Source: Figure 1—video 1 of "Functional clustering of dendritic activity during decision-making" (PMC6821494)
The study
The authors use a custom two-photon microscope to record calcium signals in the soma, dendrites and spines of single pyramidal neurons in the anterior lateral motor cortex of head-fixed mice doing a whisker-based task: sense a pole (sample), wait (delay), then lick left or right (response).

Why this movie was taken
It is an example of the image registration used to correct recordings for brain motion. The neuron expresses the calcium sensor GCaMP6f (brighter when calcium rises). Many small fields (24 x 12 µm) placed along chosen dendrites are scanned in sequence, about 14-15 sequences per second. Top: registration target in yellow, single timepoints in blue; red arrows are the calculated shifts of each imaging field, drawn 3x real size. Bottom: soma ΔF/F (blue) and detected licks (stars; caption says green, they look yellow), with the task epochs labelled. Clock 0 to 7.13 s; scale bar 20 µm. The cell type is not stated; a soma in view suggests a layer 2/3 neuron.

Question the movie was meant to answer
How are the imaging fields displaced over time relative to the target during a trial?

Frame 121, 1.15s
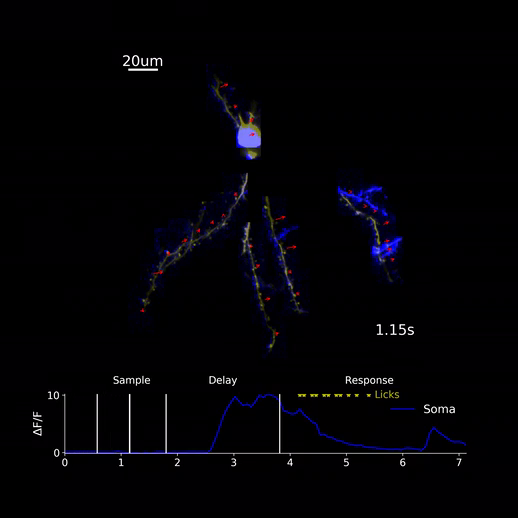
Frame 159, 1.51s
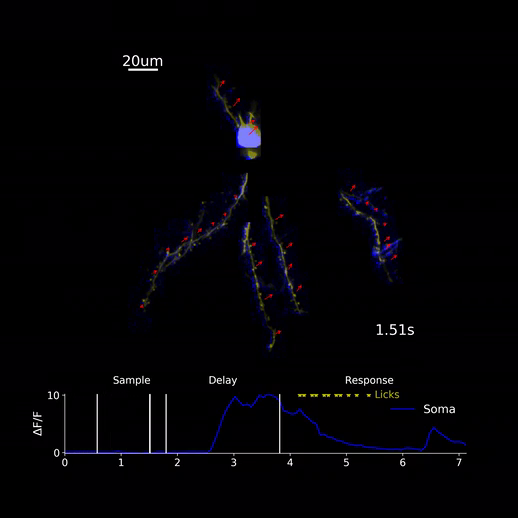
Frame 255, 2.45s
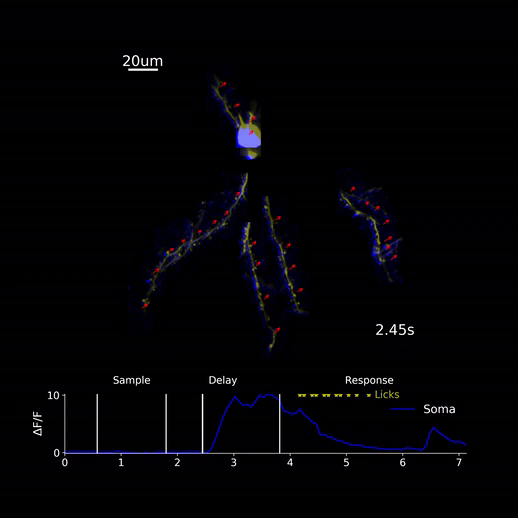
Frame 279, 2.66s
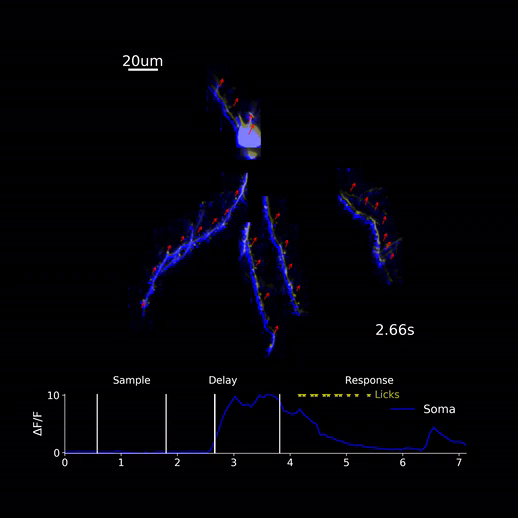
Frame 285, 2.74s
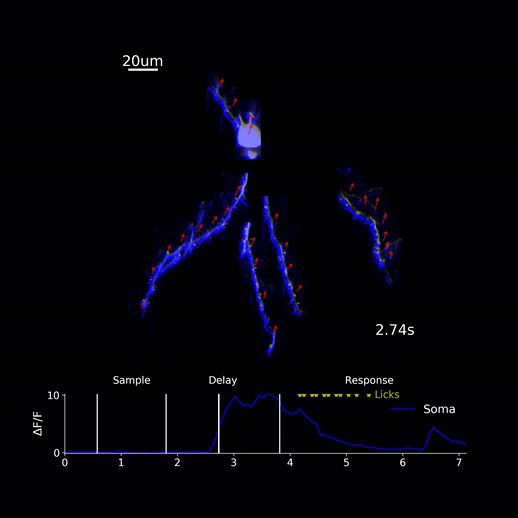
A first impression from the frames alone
One spine stays active for a second or more before both cell-wide bursts and persists after the second. Frames show this spot brightening at about 1.08-1.15 s and staying bright through the sample-to-delay change to 2.45 s, just before the burst at 2.59 s. It brightens again from 5.69 s and is bright in most scans from 6.05 s to the burst at 6.41 s, then remains bright to 7.13 s while the shaft is at rest. Established knowledge: GCaMP6f decays within tenths of a second after a brief event, so a signal this long needs repeated calcium entry or unusually slow clearance. Inference: the spine probably receives sustained local input, perhaps a lasting trace of the sensed pole or a persistent presynaptic partner. One spine cannot fire the cell, but it could report an input group that builds before firing. Two bursts in one trial cannot establish prediction.

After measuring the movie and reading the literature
One spine stays active outside cell-wide bursts
A single dendritic spine keeps a raised calcium signal for about 1.4 s before one cell-wide burst and 0.7 s before the next, and outlasts the second, but the authors already chose this same spine as their example of independent activity and plotted similar behaviour in another trial.

Some tests that the wider claim needs cannot be run here: no glutamate sensor, no receptor block, no image of the presynaptic axon, and too few trials to test prediction. What can be tested is whether one spine is active while its cell is quiet, and it is.

The spine lies at the bend of the lower-left branch. Over the movie's 100 distinct scans, its signal steps up at 1.15 s and stays above the earlier maximum in 20 of 20 scans until the burst at 2.59 s. It rises again at 5.69 s and stays up in 10 of 10 scans until the burst at 6.41 s. The shaft on both sides and a neighbour spine stay flat. Of 59 bright spots tested alike, only this one is up in at least 90% of scans in both periods. It outlasts the second burst but not the first (1 of 2), and its burst values are near saturation, so persistence is the weaker half of the claim.

Some measurements cut the other way. The first rise falls on the scan with the worst field match, and the first baseline had more overlap with a red arrow. Neither suffices: the second rise has no such change, raised scans with a stable field are still nearly twice baseline, and displacement does not track the signal (r = 0.07). A bouton touching the shaft is not excluded.

The paper already holds this result. Mapping the movies onto each other shows that it is the spine chosen for Figure 2B. There, in another trial, it rises in the sample epoch with the soma silent, then climbs for over a second before a late event and outlasts it. The caption notes the independent activity, and Figure 3 measures it across spines. What is left over is one more trial with a longer lead.

Repeated local synaptic input is the likeliest cause, because the spine returned from the first burst to baseline within about 0.7 s, so it does not simply clear slowly. That is inference, for this one spine. The idea that it reports inputs building towards a burst fares badly: a sustained lead is seen in 3 of 9 bursts over three movies, and 1 of 3 isolated spine events in the screencast is followed by a burst within 3 s. A pole memory is untested; in the other plotted trial the sample event ends by the delay. Verdict: a true observation, already the paper's example, with no firm evidence beyond it.

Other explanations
1. Brain motion, focus or overlap with the yellow target (about 5%). For: the first rise coincides with the worst correlation (0.54 at 1.15 s). Against: offset and correlation recover by 1.51 s while the spine stays raised; second onset without displacement; r = 0.07 with displacement, 0.09 with field correlation; the same spine is active after registration. Axial position was not measured directly.

2. Display artefact (arrow, chroma coding, saturation; about 5%). For: arrow overlap correlates at -0.33 with the signal and was larger in the first baseline. Against: the second lead has similar overlap before and after (6.6, 7.8), and the low-overlap baseline is the same (69). Saturation does weaken the persistence claim after burst 2.

3. Bouton or separate fibre touching the shaft (about 10%). For: foreign fibres light up elsewhere in this movie (right branch, 1.1-1.4 s). Against: the spot is at a constant place, joins the cell-wide bursts, and the authors masked it as a spine; shaft bleed-through could explain the joining, so it is not excluded.

4. Slow clearance in this spine as sole cause (about 5%). For: slow decay after burst 2. Against: return to baseline after burst 1, and step-like onsets with no burst before them.

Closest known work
PMC6821494 (opened; the source paper, and the nearest): same spine, same session, similar behaviour in a different trial. Left as new: only this further trial with a longer first lead. PMC6974354 (search abstract only, not opened): soma-tuft coupling in V1 layer 5, branches not spines. PMC4166350 (abstract only): dendritic plateaus of several hundred ms, dendrite level. PMC3777791, tried for GCaMP6 kinetics, was not available, so the decay argument rests on established knowledge and the comparison within the movie.

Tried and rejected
Arrow overlap, displacement and window drift as the source of the rise. Other bends and other bright spots: none of the remaining 58 shows the pattern independently. That this is the trial of Figure 2B: soma traces differ. Spine activity as a reliable burst precursor: 3 of 9 bursts, 1 of 3 isolated events. In the registered movie the spine is the largest riser before the late event (+45; next +9), but in the sample epoch the soma edge changes more (+61 against +37). Automatic soma event calls in the screencast had a wrong baseline; fixed axis readings replaced them, event widths are not used, and the absence of a soma burst near 22:28 is read by eye because the -2.8 reading there is spurious. Trace readings of Figure 2-video 1 after 9.4 s are contaminated by the legend and moving cursor, and unused.

